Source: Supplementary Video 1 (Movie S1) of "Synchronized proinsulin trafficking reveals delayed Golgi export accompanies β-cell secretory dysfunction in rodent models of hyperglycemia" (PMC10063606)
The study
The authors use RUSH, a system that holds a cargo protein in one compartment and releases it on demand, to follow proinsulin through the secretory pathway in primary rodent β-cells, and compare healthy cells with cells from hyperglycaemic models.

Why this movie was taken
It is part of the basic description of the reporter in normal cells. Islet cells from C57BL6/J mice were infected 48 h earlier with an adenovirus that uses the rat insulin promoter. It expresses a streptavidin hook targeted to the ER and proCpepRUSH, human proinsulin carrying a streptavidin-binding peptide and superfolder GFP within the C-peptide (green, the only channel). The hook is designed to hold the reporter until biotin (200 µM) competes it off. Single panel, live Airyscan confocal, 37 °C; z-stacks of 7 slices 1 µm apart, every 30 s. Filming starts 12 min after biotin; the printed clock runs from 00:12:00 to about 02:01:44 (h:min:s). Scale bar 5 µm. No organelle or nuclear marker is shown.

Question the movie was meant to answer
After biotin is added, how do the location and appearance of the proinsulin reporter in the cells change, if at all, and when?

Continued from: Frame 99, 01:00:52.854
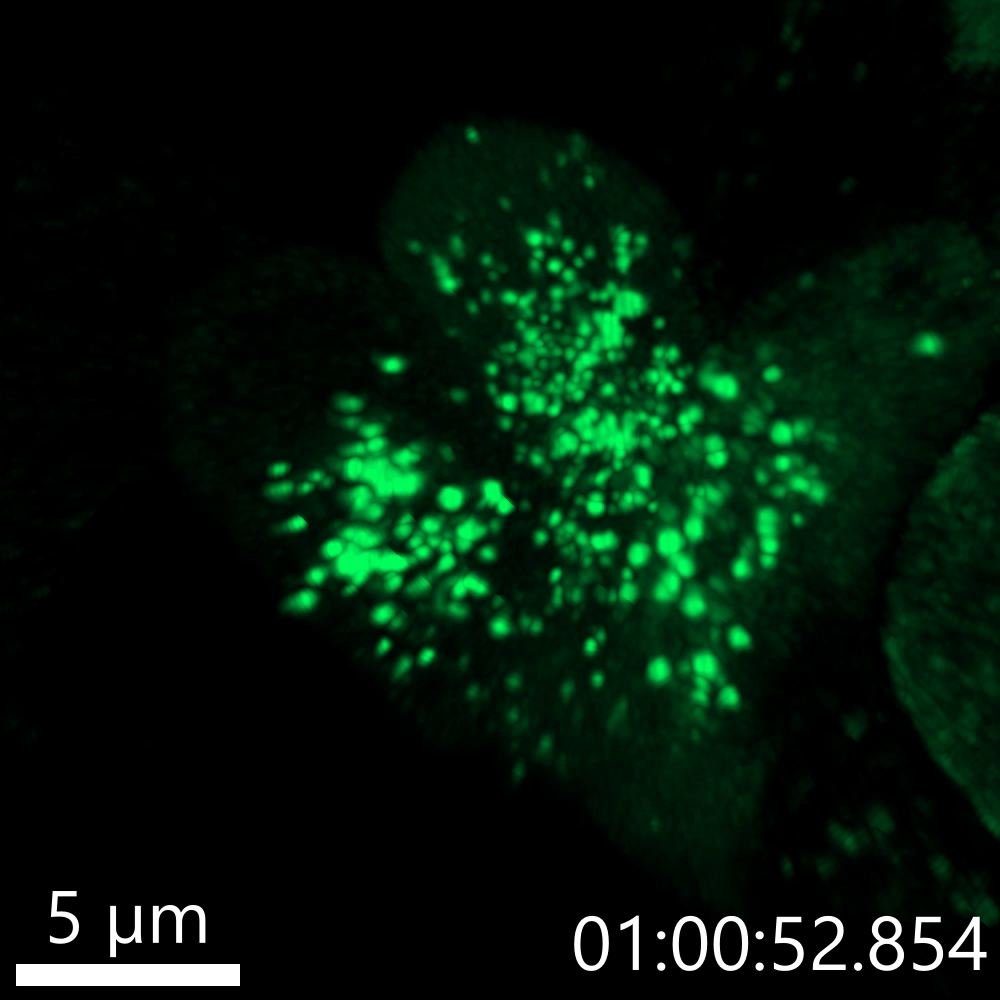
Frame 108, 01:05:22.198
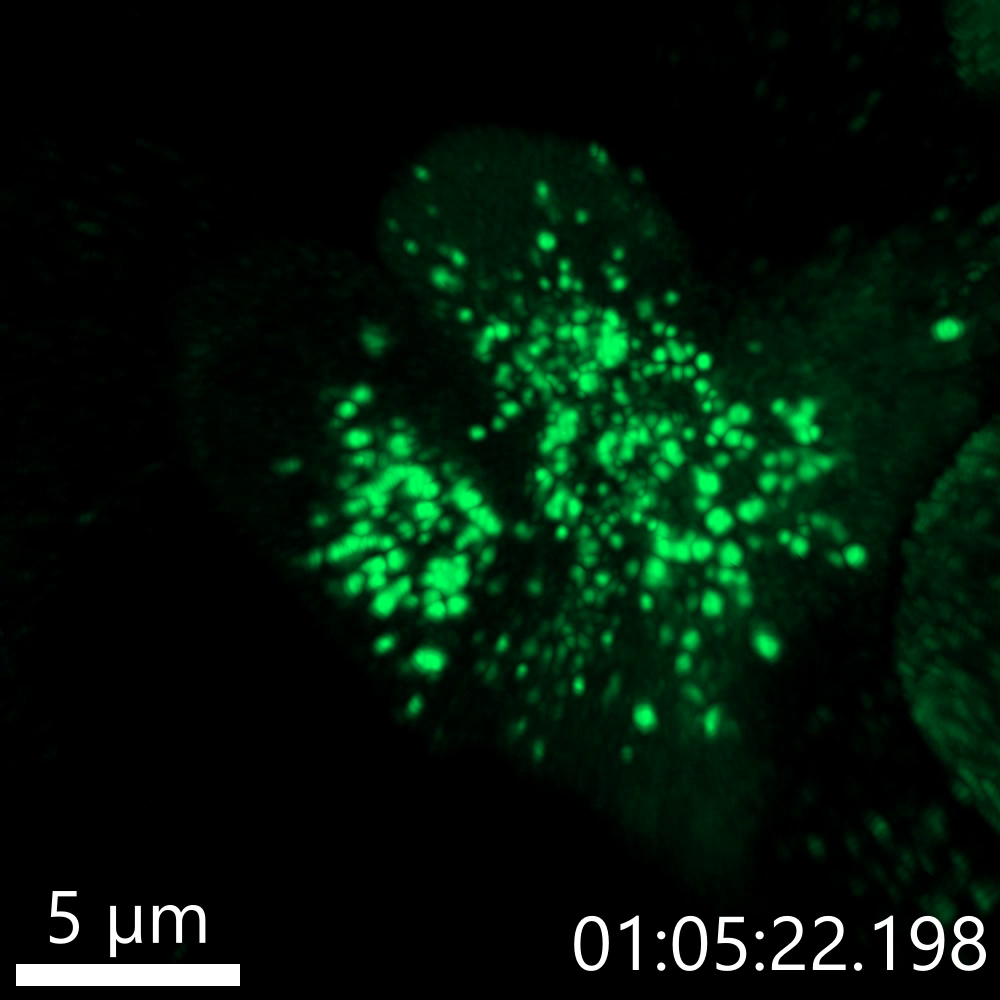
The right cell is now clearly dispersing its carriers. One round body appears about 1 µm beyond the nearest bodies by 62 min and is at or near that outer position in most later frames, which suggests a quick run followed by a loose hold, although it could have risen from below the imaged slices. The lower file also spreads apart. Its bodies are mostly 0.3 to 0.5 µm. The haze in its outer arm is down to about a quarter of its starting level, consistent with a mostly emptied ER. Bleaching is unlikely to explain that, because the hazy cell beyond it has not dimmed.

The left cell makes me temper my last note. Its merged patches resolve further into round bodies, but most regather into a compact cluster by 64 to 65 min, with fewer at the far edge. Packaging therefore advances while net dispersal does not, perhaps because carriers shuttle back and forth or stay tethered near the Golgi.

The upper cell's swarm opens into small groups with gaps between them. A few puncta occupy its free edge, and fine ones populate the field below the junction, whose owner is uncertain. Most carriers remain central, and no secretion can be identified.

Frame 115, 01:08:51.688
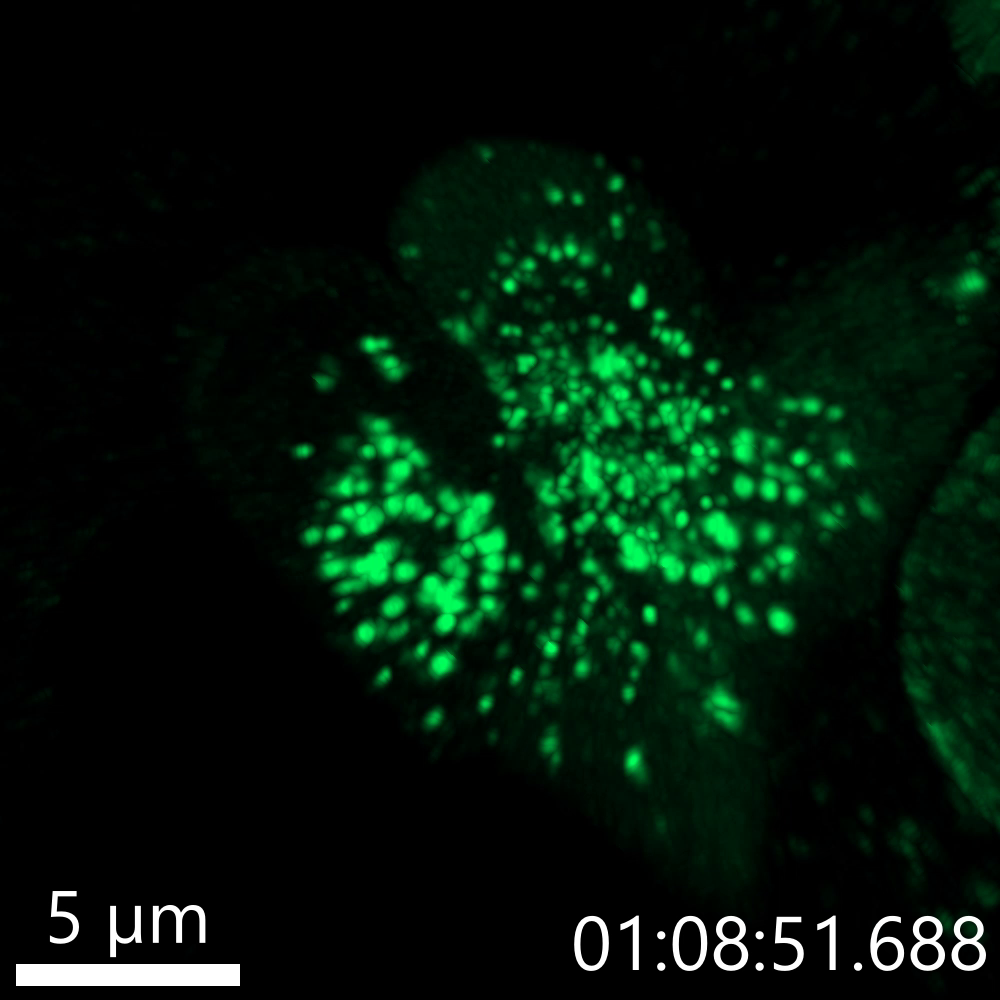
The left cell is now sending single carriers well beyond its Golgi region, in short excursions while most cargo stays put. From about 66 to 68 min, a lone body on its upper side is joined by others. By 68 min one body has reached the far edge, roughly 3 µm from the cluster, and is gone 30 s after it was last seen at 68.4 min. It may have moved back or out of the imaged slices; one disappearance cannot be called exocytosis. The cluster remains a crowded ring of bodies, so net dispersal is still modest.

The upper cell extends a loose arc of puncta toward its free edge from about 68 min, though its centre stays crowded. Puncta below the junction form short radiating files by 69 min, suggesting microtubule tracks, which are unlabelled here.

In the right cell, most bodies rearrange locally and keep their larger size, while its outlying body drifts about 1 µm. Secretion remains unshown.

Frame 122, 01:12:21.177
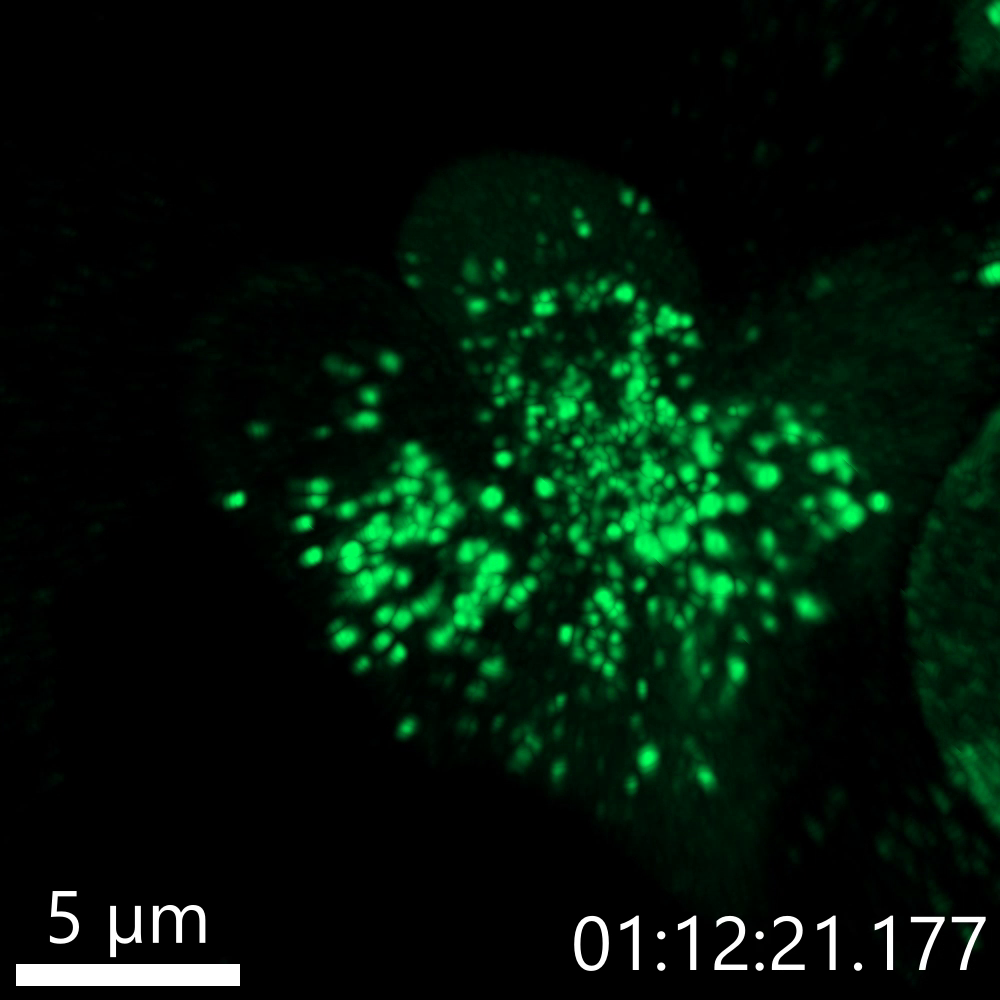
The left cell holds a carrier at its margin again. A lone body is at the far edge from about 70.5 min, and through 72 min it stays there while travelling about 2.5 µm along the margin. The body there at 67 to 68 min was gone within 30 s, but an earlier one stayed near that edge from about 49 to 57 min, so holding is not new. Travel along the edge fits the submembrane microtubules known in β-cells, which run parallel to the membrane (PMC9305484), or loose capture in the cortical actin; neither is labelled and docking isn't shown. Behind it, the crowded ring opens into looser groups with gaps, so net dispersal is progressing modestly.

In the right cell, the outlying body reaches the edge of the field, about 4.5 µm from where it appeared at 51 min. This is the clearest net outward movement so far, though too slow overall for one continuous run. Nearer in, other bodies gather on the outer side from about 71 min, most 0.3 to 0.5 µm across.

The upper cell's arc persists and its centre thins unevenly, yet few puncta reach the free edge. Below the junction, the radiating files collapse into a tight group by 71 to 72 min. Those alignments were short-lived, so they are weaker evidence for stable tracks than I suggested. Secretion remains unshown.

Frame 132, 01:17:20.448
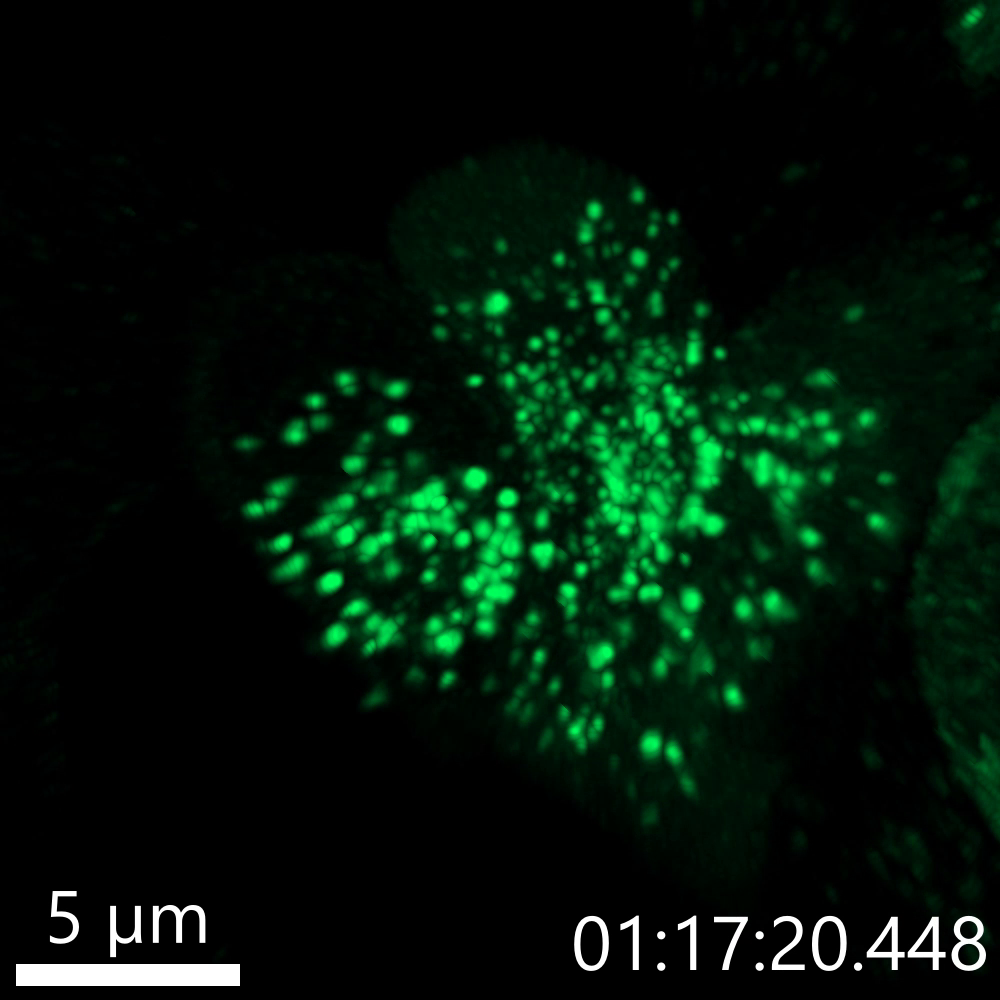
Dispersal now reaches the periphery in the left cell as a population rather than as single carriers. At 72 min one body held its far edge; by about 74 min a loose row of round bodies lies along that margin and the lower one, and it is still there at 77 min. Behind it, the cluster stays bright but more open, so the Golgi region is still supplying or holding cargo. Sustained occupancy fits capture by cortical actin better than chance visits, though docking can't be seen.

The upper cell sends more puncta toward its free edge, mostly along one side of the cap. The other side holds fewer and fainter ones, as it has since about an hour after biotin, so carriers can get there; the nucleus may take up part of that space. A bright merged patch near the junction with the right cell breaks into separate puncta between about 75 and 77 min, consistent with late packaging or unpacking of a crowd.

The right cell's far outlying body leaves the field at about 75 min. Its other bodies spread into outward files without extending their outer limit much. Below the junction, the tight group has loosened by 77 min, so that gathering was transient. Secretion remains unshown.

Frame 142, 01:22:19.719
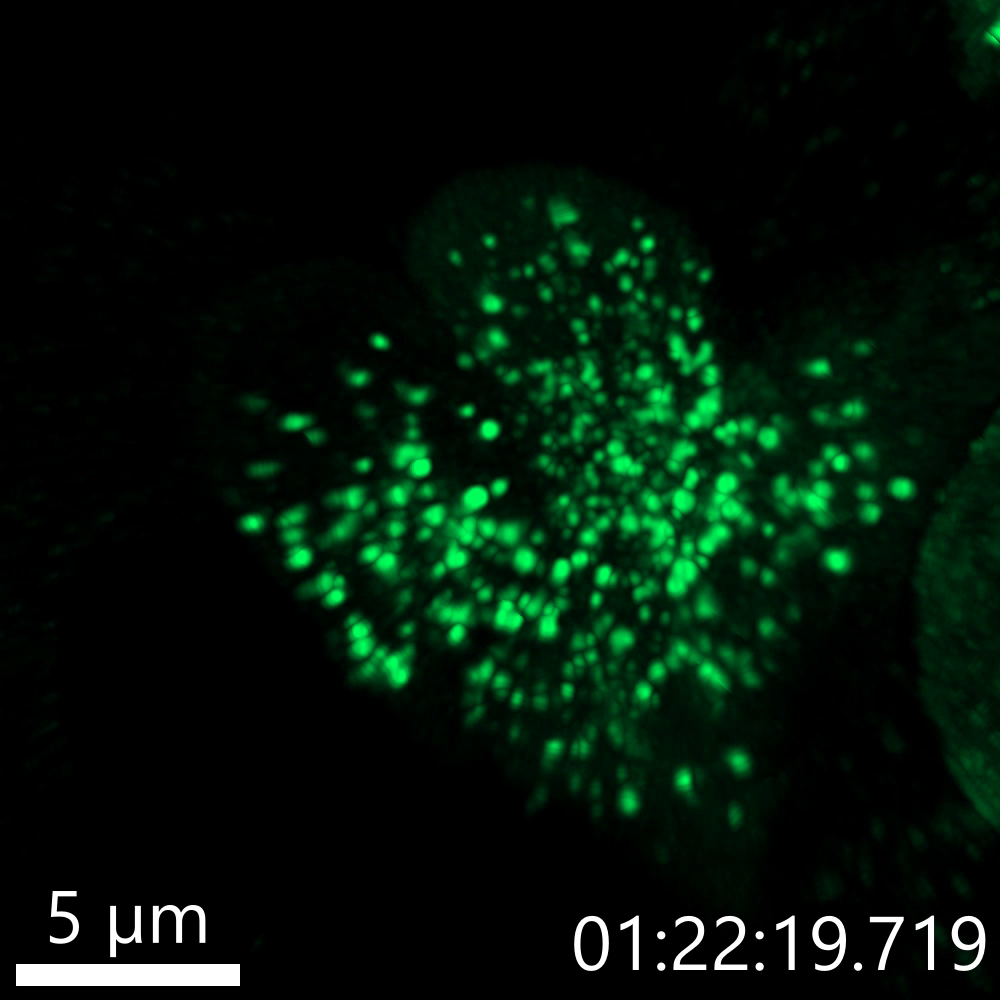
The upper cell is now filling its cap more evenly. The side that held fewer carriers gains them: it shows about 7 puncta, many faint, at 76 to 79 min and about 12 by 81 min, and by 82 min several puncta and a brighter patch lie there and near the free edge. The fuller side gains a few as well. The sparse area is therefore accessible, at least in some slices, which weakens the idea that the nucleus keeps carriers out of it. Behind them, the dense ridge near the right-hand junction loosens into separate puncta, consistent with the Golgi-region store emptying outward.

The left cell's crowded centre persists through about 81 min, then is more broken up at 82 min, while bodies remain along its lower margin. That sustained occupancy supports peripheral retention, although individual carriers may exchange and cortical actin is unlabelled.

The right cell's outer limit barely advances, and its bodies mostly reshuffle. Plenty of bright carriers remain in all these cells, so there is no sign of wholesale discharge; individual secretion events can't be judged.

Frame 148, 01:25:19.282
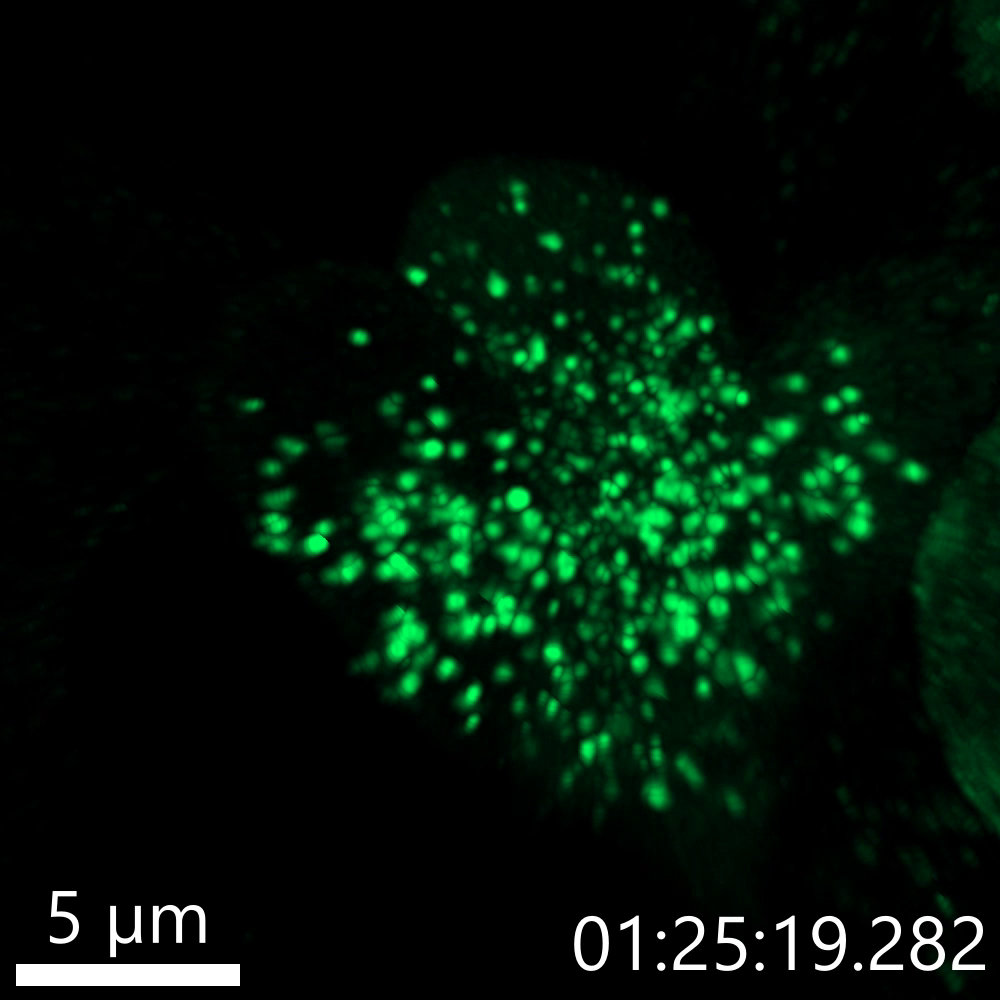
The cells are now in a near-steady state of dispersal, with carriers exchanging positions while the overall distribution changes little. In the upper cell, a few puncta occupy the free edge in each frame, including one at its far-left margin by the end, but their number hardly differs from that of the previous few minutes. Its newly filled side of the cap also keeps its carriers. Most fine carriers stay central, so the periphery is being maintained by exchange rather than rapidly filled.

In the left cell, the centre that looked broken up at 82 min is again occupied by crowded groups by 85 min, so I should not have hinted that it was emptying. Bodies still line its lower margin, although their grouping changes, which fits a retained but mobile peripheral pool. One large round body, probably the same one, shifts about 1 to 2 µm back and forth near the upper cell.

The right cell's outer bodies regroup into a loose ring, with little gain in reach. The carriers remain abundant, so no net discharge is evident.

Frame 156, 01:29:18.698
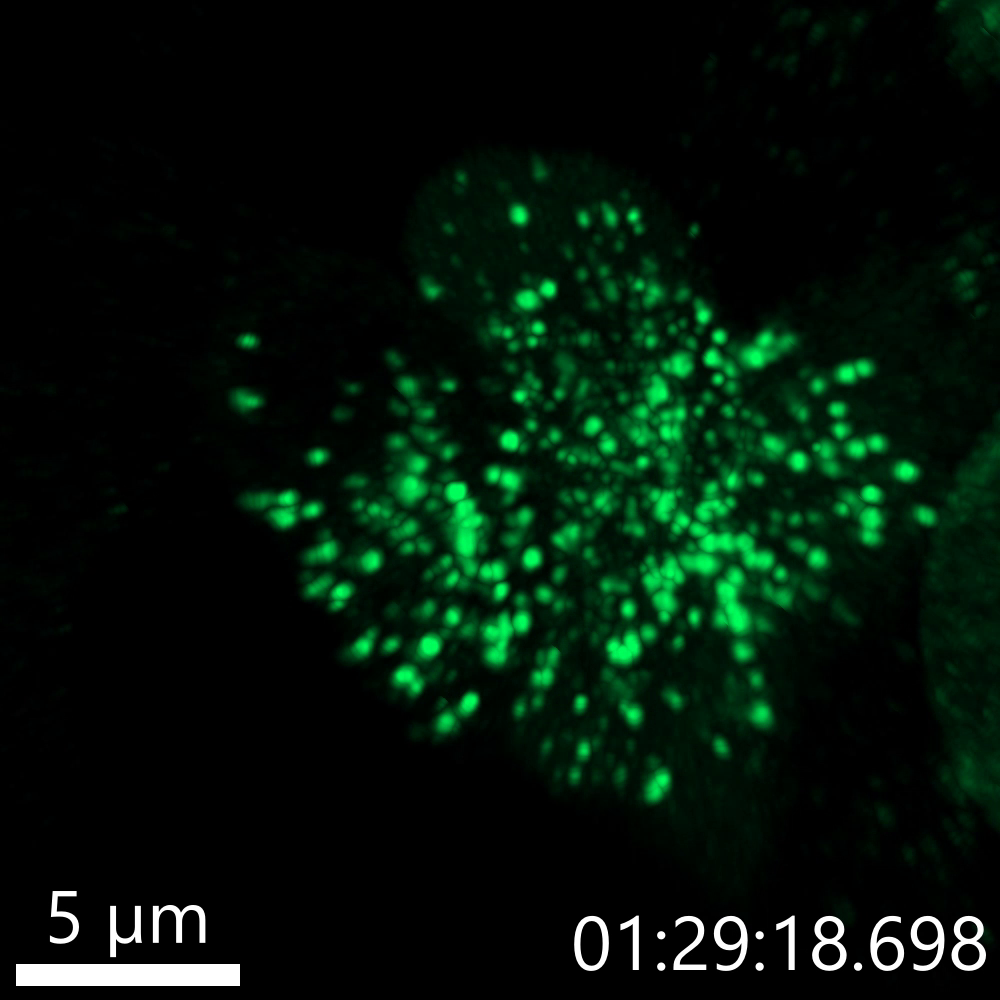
The left cell is now distributing its carriers more evenly, shifting the balance from its Golgi-region crowd toward the periphery. The dense groups still present at 85 min separate by about 87 min, and bodies fan out to the lower margin with wider gaps. The upper part of its far edge, already occupied at 85 min, keeps its bodies, and by 89 min one lies roughly 1.5 µm higher. A bright merged clump persists on its inner side, so some carriers probably still cluster, or overlap unresolved.

In the lower part of the right cell, an elongated file forms by about 87 min and is still recognisable, though more broken, at 89 min. It points outward and lasts longer than a chance alignment in one frame, so it fits transport or pausing along a shared microtubule bundle, which is unlabelled here. The cell's outer limit barely moves.

The upper cell keeps its fine central swarm and a few changing edge puncta. Carriers remain abundant throughout, with no sign of mass discharge.

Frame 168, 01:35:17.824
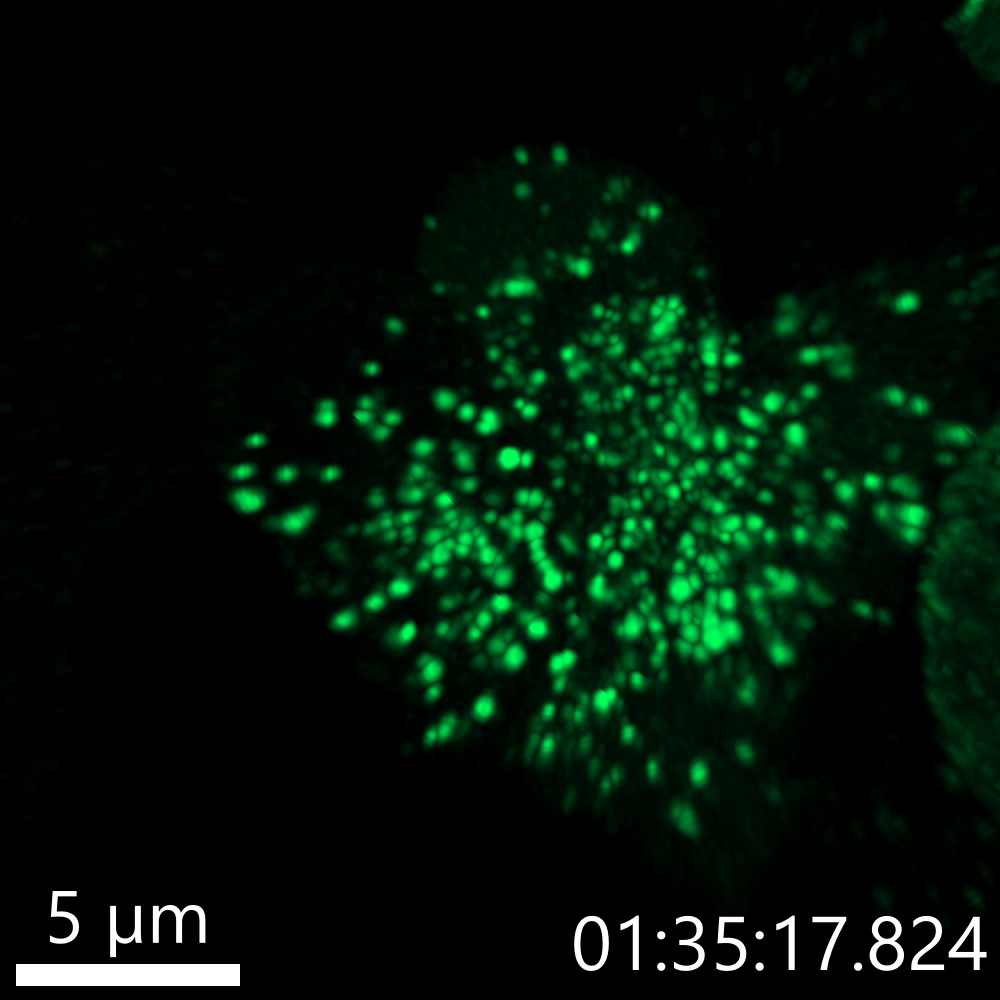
The right cell is extending the reach of its main group of carriers after a long stretch of mostly local reshuffling. Until now only one lone body had been seen far out along its outer arm, and that one left the field at about 75 min. From about 92 min a body lies beyond the upper-outer limit of the rest, and by 93 to 95 min one holds a position roughly 1.5 to 2 µm farther out, with others reaching the neighbouring cell's border. That persistence fits outward transport followed by a hold, though exchange between carriers could look the same. The file I read as a possible microtubule track is no longer distinct. Nearby, bodies crowd into a dense patch at about 92 to 94 min, which thins by 95 min but leaves a smaller bright patch, so its nature is unsettled.

In the left cell, the far-edge pool is retained: a body stays along that margin throughout, ending about 1 to 2 µm lower and joined by others. Its inner clump breaks up, but many bodies still crowd its centre.

The upper cell's edge puncta come and go around a stable central swarm. Carriers remain abundant, with no mass discharge.

